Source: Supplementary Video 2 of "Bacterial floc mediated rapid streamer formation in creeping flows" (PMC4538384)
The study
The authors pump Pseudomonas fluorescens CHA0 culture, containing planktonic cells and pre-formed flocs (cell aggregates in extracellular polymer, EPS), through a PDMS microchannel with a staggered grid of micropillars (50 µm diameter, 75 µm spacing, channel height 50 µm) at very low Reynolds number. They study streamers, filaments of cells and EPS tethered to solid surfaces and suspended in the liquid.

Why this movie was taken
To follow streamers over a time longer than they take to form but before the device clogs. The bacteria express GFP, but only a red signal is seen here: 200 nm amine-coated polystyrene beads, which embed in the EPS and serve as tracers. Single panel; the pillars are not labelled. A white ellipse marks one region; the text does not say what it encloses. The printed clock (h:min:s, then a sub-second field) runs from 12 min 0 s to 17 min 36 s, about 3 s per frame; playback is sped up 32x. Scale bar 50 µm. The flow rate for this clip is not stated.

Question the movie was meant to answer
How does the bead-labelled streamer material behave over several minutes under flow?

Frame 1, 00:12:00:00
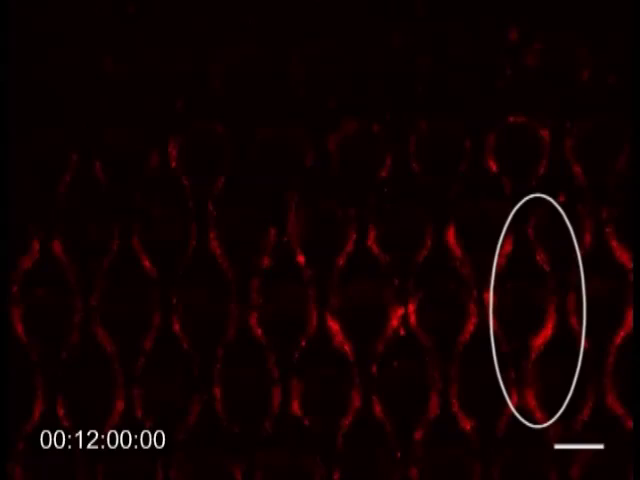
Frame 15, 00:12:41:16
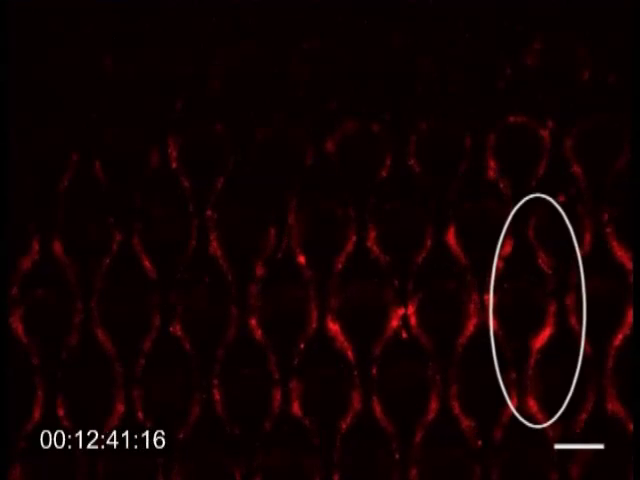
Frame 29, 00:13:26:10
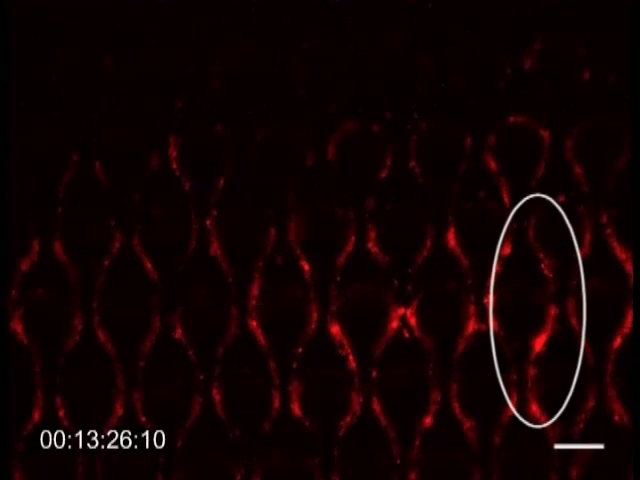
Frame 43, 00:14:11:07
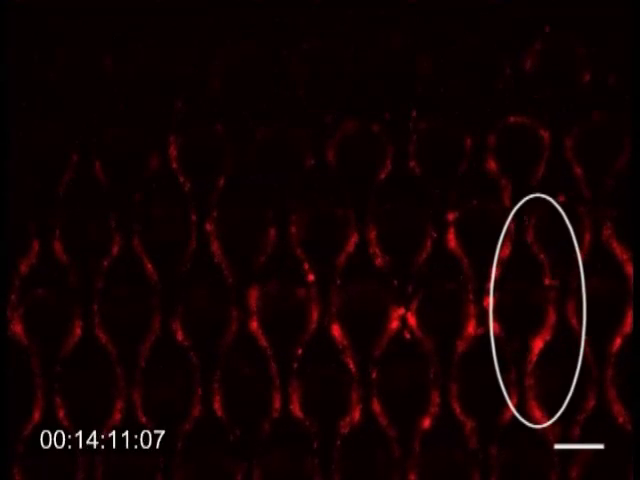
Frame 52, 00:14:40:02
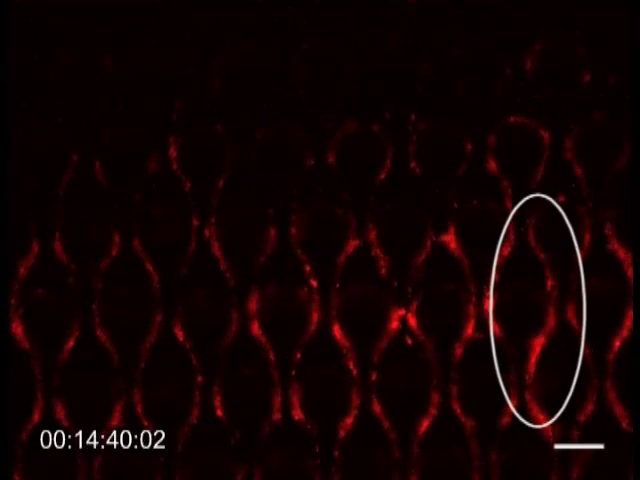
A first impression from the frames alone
Isolated satellite cluster creeps away from the fixed junction with no visible tether. Seen: a few beads sit just below the junction in all sheets, separated by a dark gap. The junction keeps its place, while the satellite ends clearly farther downstream, by very roughly 15-20 µm judged by eye. Established: an untethered particle in a pumped channel would leave within a frame or two. Inference: bead-poor EPS probably holds it and pays out slowly. Since its anchor is fixed and little other labelled material is nearby, it may be a cleaner creep gauge than the strand tips and evidence for structural EPS that the beads miss. It could instead be crawling along the channel floor or ceiling.

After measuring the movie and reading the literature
Bead clump creeps and recoils behind biofilm junction
One tiny bead clump that starts out against a biofilm junction drifts roughly 18 micrometres downstream in five and a half minutes, jerking forward and back in time with the surrounding strands, which suggests, but does not prove, that slime too sparsely labelled to see still holds it.

What is not shown comes first. No tether is visible in any frame. I first read a fading glow between cluster and junction as a possible link, but an unlinked synthetic cluster pasted at the same distances gives as much glow, so blur explains it. A z-stack, matrix stain or stopped-flow test is needed and cannot be run on this movie.

The cluster and its travel are real: one cluster, 107 of 107 frames, about 19 px (18-20 µm) downstream in 336 s, with static controls still. Its distance from the junction grows less, 10-15 µm, because the junction also deforms. Growth is absent for 47 frames, fast to about frame 66 after a step at frame 50, then slow as the next pillar nears. So the claim of a fixed anchor and a cleaner creep gauge fails.

Position matters. The cluster lies in a pocket: biomass fills the throat above, strands flank it, and a pillar closes it below. A loose particle would not necessarily leave at once, although U is about 2,000 times faster than the cluster.

The cluster keeps step with the network: r = 0.77 over 106 steps against time-shifted nulls below 0.3, and two trackers agree. Of its 21 clear upstream steps, 17 coincide with upstream motion of the network. This shows coupling but cuts both ways: strands that recoil could also push pocket fluid, and a trapped loose clump would then recoil too. The early match with the left lobe (r = 0.91) and Fig S2b, apparently this field mirrored at 10 min with a clump touching that lobe, suggest that the cluster came from the junction. Later the right strand and far strands match about as well, so the point of attachment is unknown. I hold sparsely labelled EPS coupling at about 65% and the loose-clump rival at about 25%.

The source paper uses this video for steady creep of visible streamers, and the cluster seems to appear, unmentioned, in the Fig 6a inset and Fig S2b. The nearest paper, from the same group, already describes intermittent creep and elastic recoil of bead-labelled streamers. Inferring hidden elastic strands from recoil is known for mucus, where breaking the strands confirmed it. What remains is one small case: a seemingly detached cluster that moves as if attached. Cause and generality are untested; Video 1 offers no tracked repeat.

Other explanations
(1) Untethered clump in a near-stagnant pocket, carried by fluid that the moving strands push, ~25%. For: the strands themselves move upstream in 17 of the 21 recoils, so recoil does not separate this from a tether; only 3 transient specks in the pocket in 101 frames; it slows towards the pillar. Against: needs ~2,000-fold slower flow than U for 336 s with reversals of 2-3 px.
(2) Crawling on floor or ceiling, ~7%. For: no z information. Against: frequent reversals, sideways excursion, rotation.
(3) Different beads replacing each other, <2%. Against: continuous track.
(4) Drift, focus or codec artefact, <3%. Against: static scale bar and ring, two trackers r = 0.97. The codec could have erased a faint strand.
(5) Cleaner creep gauge with fixed anchor (first reader): contradicted by anchor motion, 47 frames without separation growth, and steps shared with the network.

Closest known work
Nearest: PMC4997318 (Biswas 2016, opened in passages): same group, floc streamers with 200 nm beads; couplet separation in creep stages with pause and resumption, localised failure, recoil when flow is stopped. Same: intermittent creep, residual elasticity, growing separation. Differs: a visible streamer.
PMC4538384 (source, opened): creep of points on visible streamers; elastic recoil during filling only.
PMC9060506 (opened in passages): recoil of tracked disks used to infer elastic mucus strands, then confirmed by breaking them; same logic, different material, and the confirming step is absent here.
PMC10710452 (abstract only): eDNA as an essential streamer component in Burkholderia.
Left as new: one apparently detached cluster behind a junction that keeps step, including recoils, with the network under nominally constant flow.

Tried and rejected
Optical bridge as tether evidence: rejected, blur alone reproduces it. Recoil as proof of a tether: weakened, because strands and possibly pocket fluid recoil too. Coupling specific to the junction: only early (left lobe 0.91), not later. Stage drift, bead replacement, tracker error: rejected. The row-top tile in a check failed registration (2 px SD) and was discarded; 'ringC' and 'upper right' tiles contain moving material and were not used as controls. Ring profiles did not isolate a strand. The f50 speck at (349,414) lasts one frame and is not counted as a tail. Strain rates not compared with Fig 6a: normalisation formula missing from the text. Searches found no hidden-tether satellite in a streamer.

